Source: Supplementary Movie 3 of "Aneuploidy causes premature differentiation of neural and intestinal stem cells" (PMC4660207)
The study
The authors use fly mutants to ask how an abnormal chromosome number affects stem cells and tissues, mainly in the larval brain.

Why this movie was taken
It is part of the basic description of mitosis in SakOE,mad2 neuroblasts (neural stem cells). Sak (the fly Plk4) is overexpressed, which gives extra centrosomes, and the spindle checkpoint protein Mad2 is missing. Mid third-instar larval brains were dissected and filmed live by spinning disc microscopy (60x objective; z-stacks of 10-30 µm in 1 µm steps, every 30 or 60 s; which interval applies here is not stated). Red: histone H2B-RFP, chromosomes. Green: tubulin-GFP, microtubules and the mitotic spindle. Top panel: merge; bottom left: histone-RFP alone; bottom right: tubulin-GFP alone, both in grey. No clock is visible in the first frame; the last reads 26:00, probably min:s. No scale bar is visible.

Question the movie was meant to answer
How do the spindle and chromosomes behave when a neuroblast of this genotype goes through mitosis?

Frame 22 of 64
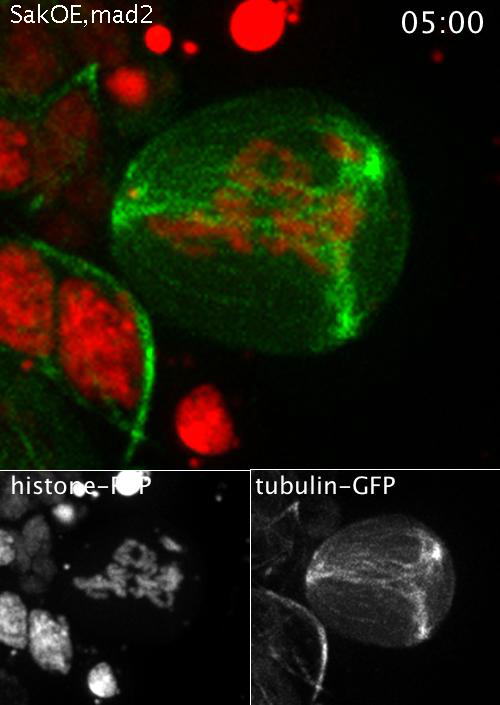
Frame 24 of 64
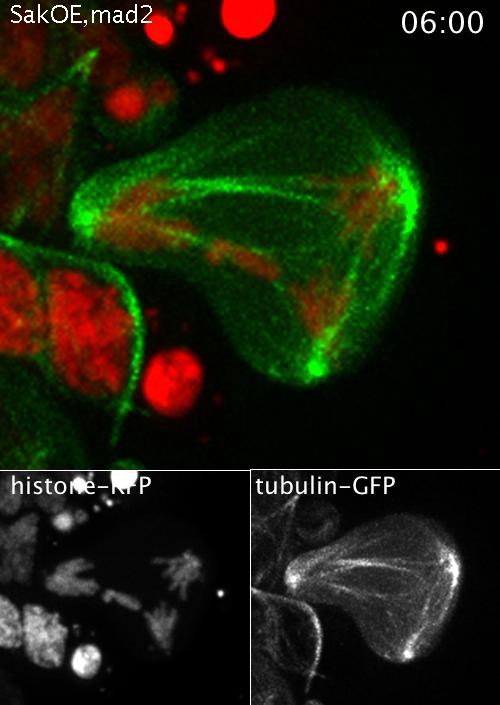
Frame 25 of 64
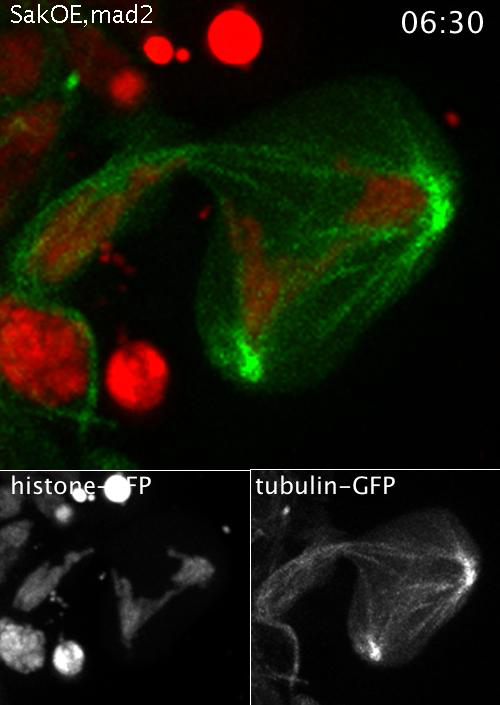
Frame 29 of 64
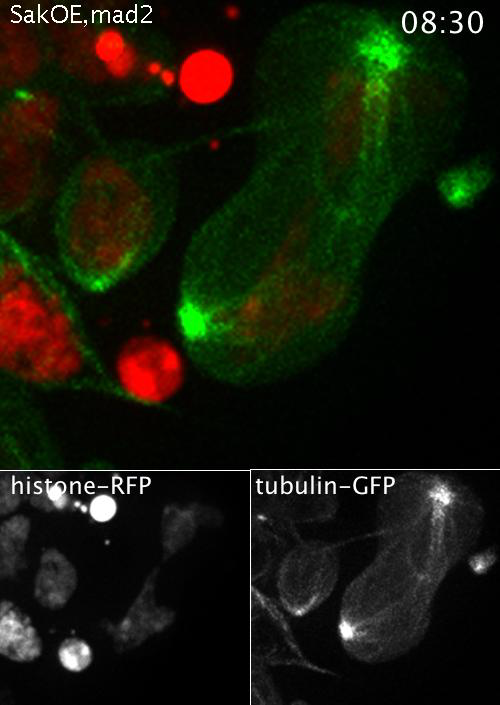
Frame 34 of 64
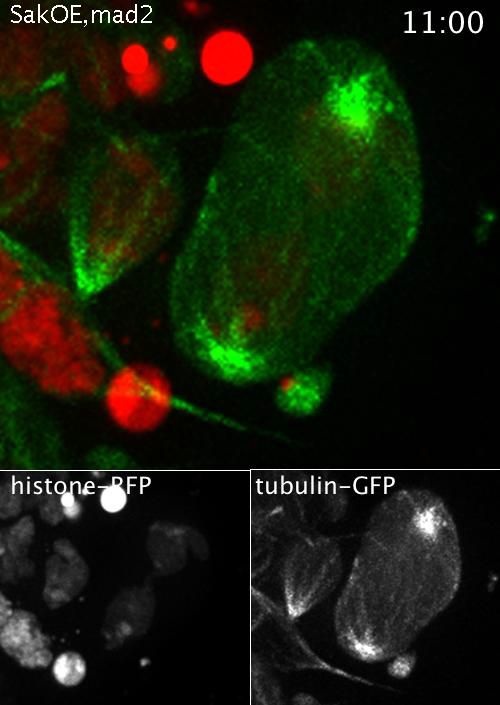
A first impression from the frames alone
Of two furrows in one tripolar cell, one closes quickly and the other regresses after its midzone bundle fades. Seen: the first cleft goes from a shallow dent to a narrow neck in about one minute. A second waist forms about 2 min later, narrows only slightly, and is almost gone by frame 33. Both furrows share one cytoplasm and one mitotic exit, so the cell serves as its own control. Established: sustained ingression needs midzone signals to RhoA/Rho1 before the contractile window ends. Inference: the second furrow may have started too late, lacked a strong midzone, or been blocked by the chromatin strand across it. The late start is a separate possibility from the weak midzone and the strand. If lateness matters, tripolar division would fail at the last-formed furrow in general.

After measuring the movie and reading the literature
One cut completes, another fails, in one cell
In one filmed fly neural stem cell pulling its chromosomes three ways, the first cut frees a daughter within about a minute and a half, but the second barely narrows and relaxes, leaving one cell with two joined nuclei; why it fails is untested.

The cause could not be tested here: no movie has a myosin or midzone marker, and only 1 of the 6 movies viewed shows a tripolar anaphase. What follows is one cell with two furrows.

The SakOE,mad2 neuroblast settles into three poles and begins to separate its chromosomes at frames 22-23. The first reader's description holds. The first cleft narrows from 225 px to 163 and then 37 px over frames 22, 24 and 25, and the left lobe is separate by frame 26 apart from a thin thread visible later. About 2-2.5 min after the first dent, a waist forms between the other two poles: 167, 151, 144, 152, 166 and 189 px in frames 28 to 33. At its deepest it is still about 79% of the narrower lobe. The cell then rounds up with two nuclei.

One part of the title needs softening. The second midzone does not clearly fade first: bundles are still measurable at the deepest waist, frame 30, and are lost by frames 32-33 while the waist relaxes. At 30 s per frame the two coincide. The bundle is splayed and lies largely along one edge, whereas the wild-type cell keeps a compact one.

Why the furrow failed is inferred. A chromatin strand lies in its plane, and the authors say that failure frequently correlates with lagging chromatids at the furrow. Several results go against a simple answer. The strand is faintest at the deepest waist. Neuroblasts usually clear trailing chromatids, and the Movie 4 cell, described as having lagging chromosomes, divides. In Movie 5 the midzone does compact, yet the cell ends binucleate. Strand and/or poor midzone remains the leading explanation at about 0.5.

Lateness is confounded with both. Movie 5 fails at its only furrow, and the paper counts 27% multipolar neuroblasts but only 7% multipolar with a cytokinesis defect, so the last furrow does not seem to fail in general. The waist may also be partly passive, since its depth follows pole separation, and the fast first cut may have been helped by pulling. The cell is therefore a poor control for itself.

Figure 1d appears to show this cell with both nuclei inside one outline, and Figure 1h counts the class. Only the furrow-by-furrow timing is left as new, in a single case of known partial cytokinesis failure in multipolar division.

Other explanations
1. Late start: about 0.15. For: second waist appears 2-2.5 min after the first, while chromatin dims (96 to 63 grey levels, frames 25-30). Against: confounded with strand and midzone in 1 cell; Movie 5 fails at its only furrow; the paper gives 27% multipolar (46 of 166) but only 7% multipolar with cytokinesis defects (out of 196), so failure does not look general (different denominators; scoring rule not stated).

2. Passive or mechanical waist: about 0.25. For: waist depth follows pole distance (maximum frame 29, deepest waist frame 30), and the cell swings at frames 27-28. Against: two-sided concavity midway between poles, for about four frames. No myosin marker. The fast first cut may also have been helped by pulling, since left tissue and right pole move apart in frames 24-25.

3. Sampled-plane artefact: about 0.05. Against: both nuclei end in one rounded cell to frame 64, and the authors draw one outline around them. Exact widths could still be affected; plane or projection is not stated.

4. Other, including photodamage: about 0.05.

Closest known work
Nearest, opened: PMC4660207 (source). It shows apparently this cell and its outcome, counts the class and states the link to lagging chromatids. Left as new: only the furrow-by-furrow timing in 1 cell.
PMC10238489 (opened, passages): in fly neuroblasts midzone/furrow Pbl-A sustains efficient ingression; severe Rho1 or ring defects cause failed or regressing furrows. Passages read concern normal bipolar asymmetric division.
PMC5569077 (opened, passages): fly neuroblasts with trailing chromatids widen the ring and elongate to clear them; furrowing rate only mildly affected.
PMC6721694 (opened, passages): multipolar division and cytokinesis failure in heated human cancer cells; cites lagging chromosomes in the bridge followed by furrow regression. No furrow-by-furrow timing in what was read.
PMC5575028 (opened, passages): tripolar mitosis in human embryos, three furrows recorded; no comparison of furrows in what was read.
PMC9016623 (abstract only): several unilateral furrows in multinucleate Dictyostelium.
From memory only, not found by search: tripolar mitosis with incomplete cytokinesis giving a binucleate daughter; midzone bundles and selective cleavage in multipolar cultured cells. Leads, not tests.

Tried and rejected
Shortest-chord search for neck 1 locked on to the neighbouring cell; replaced by column widths. Whole-cell masks merged with neighbours; only perpendicular widths kept. Repeated frames: none identical, but large motion at frames 24-25 and 27-28; a hidden time gap cannot be excluded. Absolute midzone brightness between necks: rejected, as green level varies between frames. 'Bundle fades, then furrow regresses': order not supported, since bundles remain at the deepest waist. 'Last furrow fails in general': not supported.

